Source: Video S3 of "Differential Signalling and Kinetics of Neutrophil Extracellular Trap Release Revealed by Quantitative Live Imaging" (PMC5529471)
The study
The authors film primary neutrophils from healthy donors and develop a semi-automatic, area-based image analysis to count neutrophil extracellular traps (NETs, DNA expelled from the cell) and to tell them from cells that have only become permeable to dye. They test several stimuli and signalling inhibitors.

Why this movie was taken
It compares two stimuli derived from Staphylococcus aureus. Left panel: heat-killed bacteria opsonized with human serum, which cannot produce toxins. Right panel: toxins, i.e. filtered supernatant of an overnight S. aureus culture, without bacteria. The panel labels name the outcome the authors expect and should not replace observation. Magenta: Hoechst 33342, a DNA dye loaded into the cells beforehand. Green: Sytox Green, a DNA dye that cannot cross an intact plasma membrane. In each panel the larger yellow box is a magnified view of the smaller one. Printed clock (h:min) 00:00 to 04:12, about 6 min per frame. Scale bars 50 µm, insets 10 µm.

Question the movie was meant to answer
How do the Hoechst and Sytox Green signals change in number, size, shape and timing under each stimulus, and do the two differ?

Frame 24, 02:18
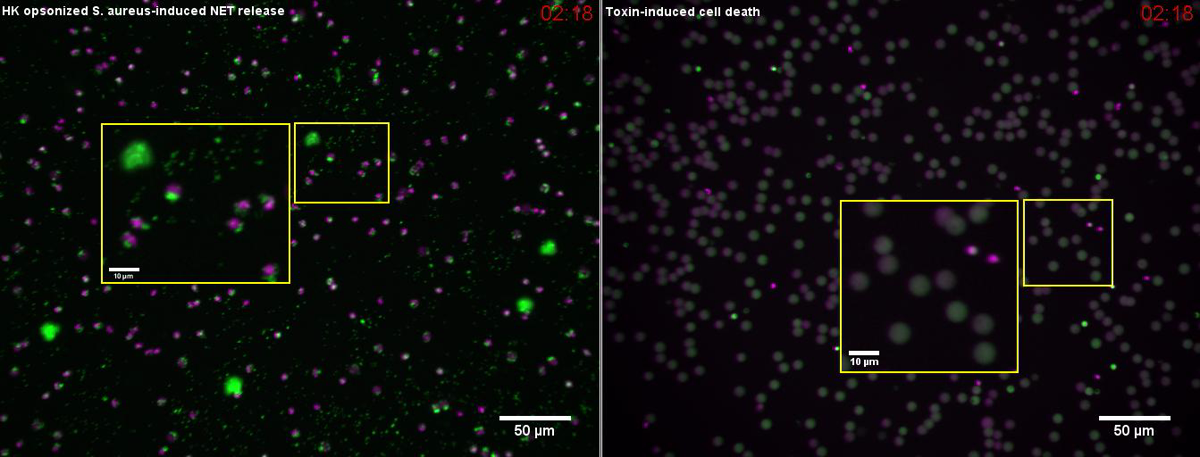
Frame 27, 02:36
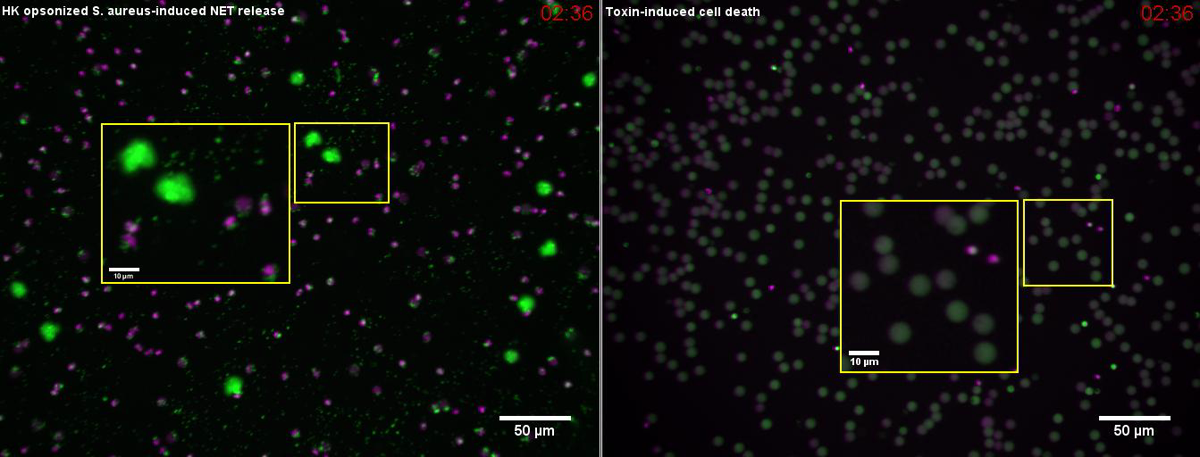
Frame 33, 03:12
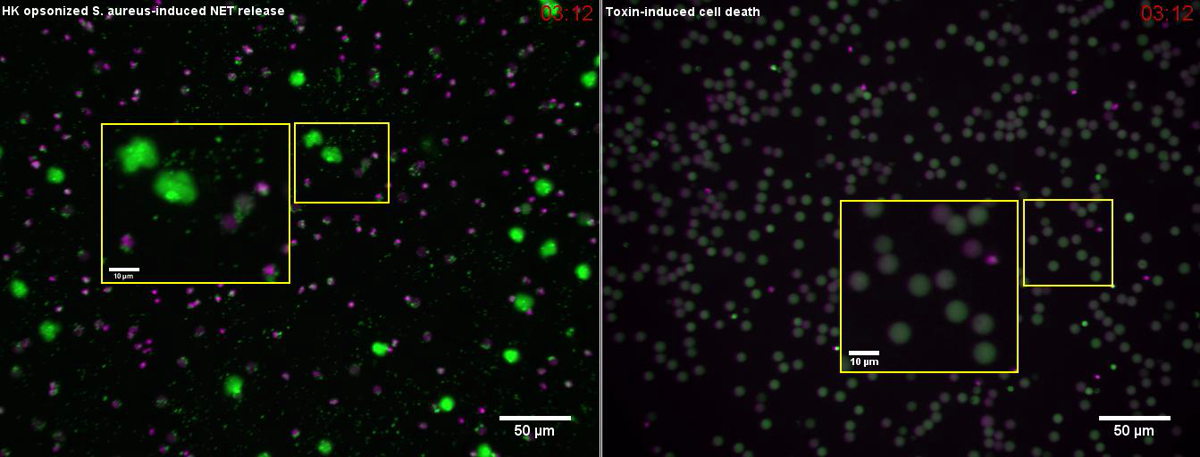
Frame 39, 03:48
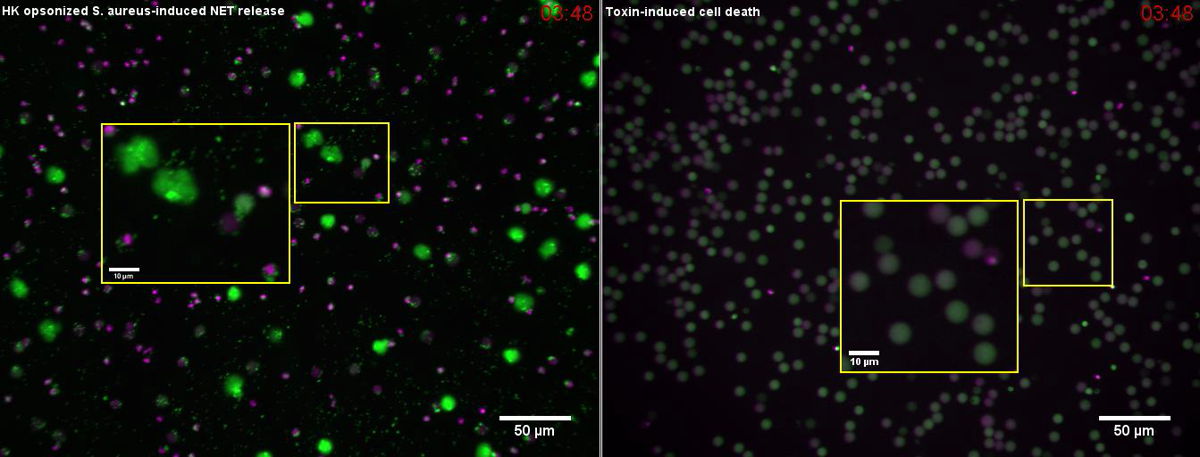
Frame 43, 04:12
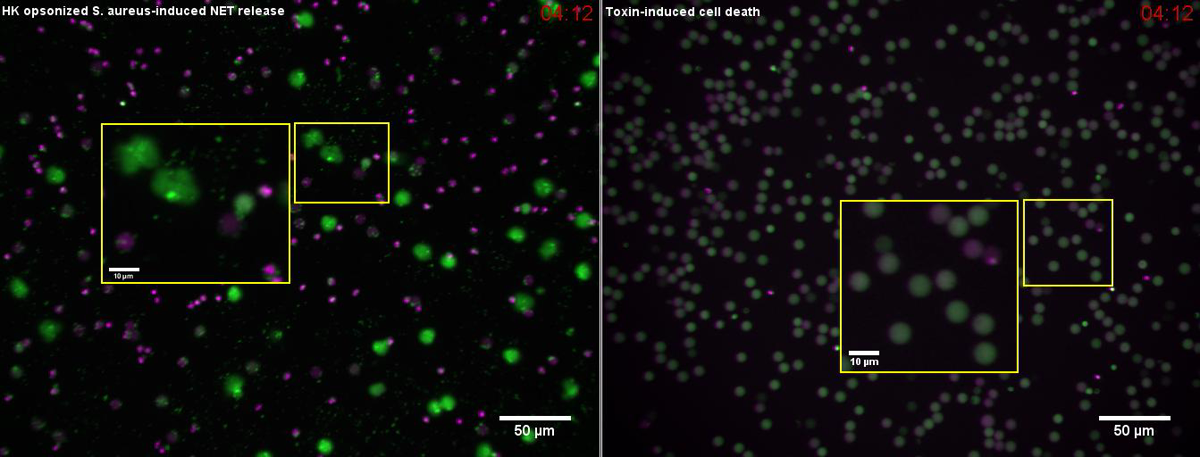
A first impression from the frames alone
One neutrophil's DNA gives far more Sytox signal as a NET candidate than as a leaky disc. Each neutrophil carries about one diploid genome, so Sytox should plateau at a similar total once the dye reaches all the DNA. In the frames, NET candidates are both larger and brighter than leaky discs. Toxin discs stay dim for two hours or more after leaking. Display scaling alone cannot explain this: the slowly leaking third nucleus in the bacterial field is also much dimmer than the patches beside it, and a few compact toxin-field nuclei reach high Sytox. Inference: NET chromatin may be more open to dye, for instance through histone cleavage or loss. Alternatively, pores may restrict dye, or hundreds of leaky cells may deplete it. Total Sytox per genome could then separate the deaths independently of area.

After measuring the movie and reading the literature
Ruptured neutrophils take up DNA dye faster
In two films showing both fates side by side, all 18 neutrophils that abruptly became DNA traps took up more green dye than any of the 106 measured leaky neighbours had by four hours, but the films cannot tell whether this is because dye enters leaky cells slowly or because trap DNA is easier to stain.

The tests that would settle the cause (raw images, excess dye, detergent at the end, a membrane marker during filming) cannot be run on these movies. What follows is therefore firm on signal and tentative on mechanism.

The direction of the observation is real. With PMA, 13 of 13 jumping NETs exceed all 44 measured discs, 31,400 against 11,000 units at four hours; with live bacteria, 5 of 5 exceed all 62 discs, 37,800 against 13,500. Both ratios are near 2.8, within one field and one display. These NETs were chosen by size and by their jump, and a PMA object already large at the start ends within the disc range. At the end of the PMA movie NETs and discs are equally bright per pixel, so the excess is area. In the main bacterial inset two NETs outshine one dim nucleus 8.5-fold at frame 33 but 3.2-fold at frame 43. The seven- to nine-fold gap between panels is unusable because panel gain is unknown. The brightest compact toxin nuclei hold about 1.4 to 2 times a disc's dye.

The first reader's premise, that every opened genome should plateau alike, is not met. Discs still gain 63% (PMA) or 27% (live bacteria) in the last hour, whereas NETs jump within about twenty minutes. In the live-bacteria movie all five NETs carried some dye before the jump, and three then rose more than fourfold. One PMA inset cell had DNA dye spread through it, without Sytox, before becoming a NET. I favour slow entry through a leaky membrane, removed by rupture, at about 60%.

Evidence also points the other way. A few PMA discs level off early, their median fitted ceiling is 26,900, below the NET median, and toxin discs nearly plateau. Fixed staining in the paper finds citrullinated histone in NETs and not in discs. Dye depletion could flatten the toxin field, since the stated 4 nM Sytox would be scarce, but cannot alone explain differences inside one field. NET totals also drift: the heat-killed-bacteria NETs lose a median 22% in the last hour.

The source paper shows the kinetics in Fig. 1A and describes permeabilisation before membrane breakage, but measures area only. The nearest opened work shows Sytox still rising after three hours in permeabilised tumour cells; Trapalyzer describes variably stained permeabilised neutrophils beside intense NETs. What remains new is a measured ratio in two movies. Whether NET chromatin has a higher ceiling is untested.

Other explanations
1. More accessible NET chromatin (citrullinated, cleaved or lost histones), about 20% as main cause. For: NETs are citH3 positive and discs negative in Figs 1C, 2B; a few S4 discs level off early; the median S4 fitted ceiling is below NET level. Against: most S1 and S4 discs still rise; compact toxin nuclei carry at least as much Sytox as swollen discs, so spreading alone does not set it. Untested.
2. Dye depletion. Possible contributor to the toxin-field near plateau (377 nuclei, field total flattening near 1.75M). Cannot alone explain differences within one S1 or S4 field. Field totals differ (S4 5.2M, S1 2.9M, toxin 1.8M), so no single budget is shown; gains unknown.
3. Display scaling. Could produce any between-panel ratio; unlikely to produce the S4 same-field ratio, where mean brightness is equal.
4. Several genomes per patch. Probable for most of the 8 non-jumping S1 objects and one of the 5 jumping ones; cannot be excluded for each S4 NET, though most have Hoechst near 3-4k in a larger aperture against 2.4k for discs.
5. Quenching, thickness or Hoechst-Sytox interaction, about 5-10%. At the S4 jump Hoechst rises in 8 and falls in 5 of 13; in the main inset it falls about a quarter or more around and after release.
6. Bacteria-bound Sytox: 3-14k before the jump in the HK field; too small, absent in S4.

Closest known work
Nearest opened: PMC5574961 (passages). Sytox Green in permeabilised tumour cells: rate and signal rise with dye, sites not saturated at 1-10 uM, and at 1-2 uM signal still rises at 3 h in chemically permeabilised cells. Same: entry and binding kinetics set brightness. Differs: no neutrophils or NETs.
PMC5529471 (source, opened): same cells and movies, slow disc and fast NET shown, counted by area.
PMC10285529 Trapalyzer (opened, passages): permeabilised neutrophils vary highly in Sytox, read as gradual permeabilisation; NETs are larger with intense signal. Same qualitative contrast; no total per genome in the passages read.
PMC13012954 (opened, passages): says some studies define NETs by size or integrated density; uses intensity features; no disc/NET ratio in the passages read.
PMC6138659 and PMC3235130: search listing only, not opened.
Left as new: only a measured same-field ratio of about 2.8 in two movies and the jump against slow filling.

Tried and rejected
Between-panel ratio as a quantity: rejected, gain unknown. Area alone to define NETs in S1: rejected, 8 of 13 do not jump. My first statement that compact toxin nuclei have ordinary totals: corrected, the highest are about 1.4-2 times a disc. One dye budget for all fields: not supported. "NETs hold their total": true of the S4 median only; of 13, three fall and five rise by more than 10%, and HK NETs fall a median 22% in the last hour, from focus, spreading, bleaching, neighbours or dye redistribution. Plateau fits for S1 discs: unconstrained. Fixed apertures of a check for named NETs and the dim nucleus were mis-centred and replaced by a check. Three mainR large objects do not jump and are not counted as NETs. The HK field yielded only 2 automatic discs, too few for a same-field median. Searches cover titles and abstracts only and found no integrated Sytox per genome for the two states.

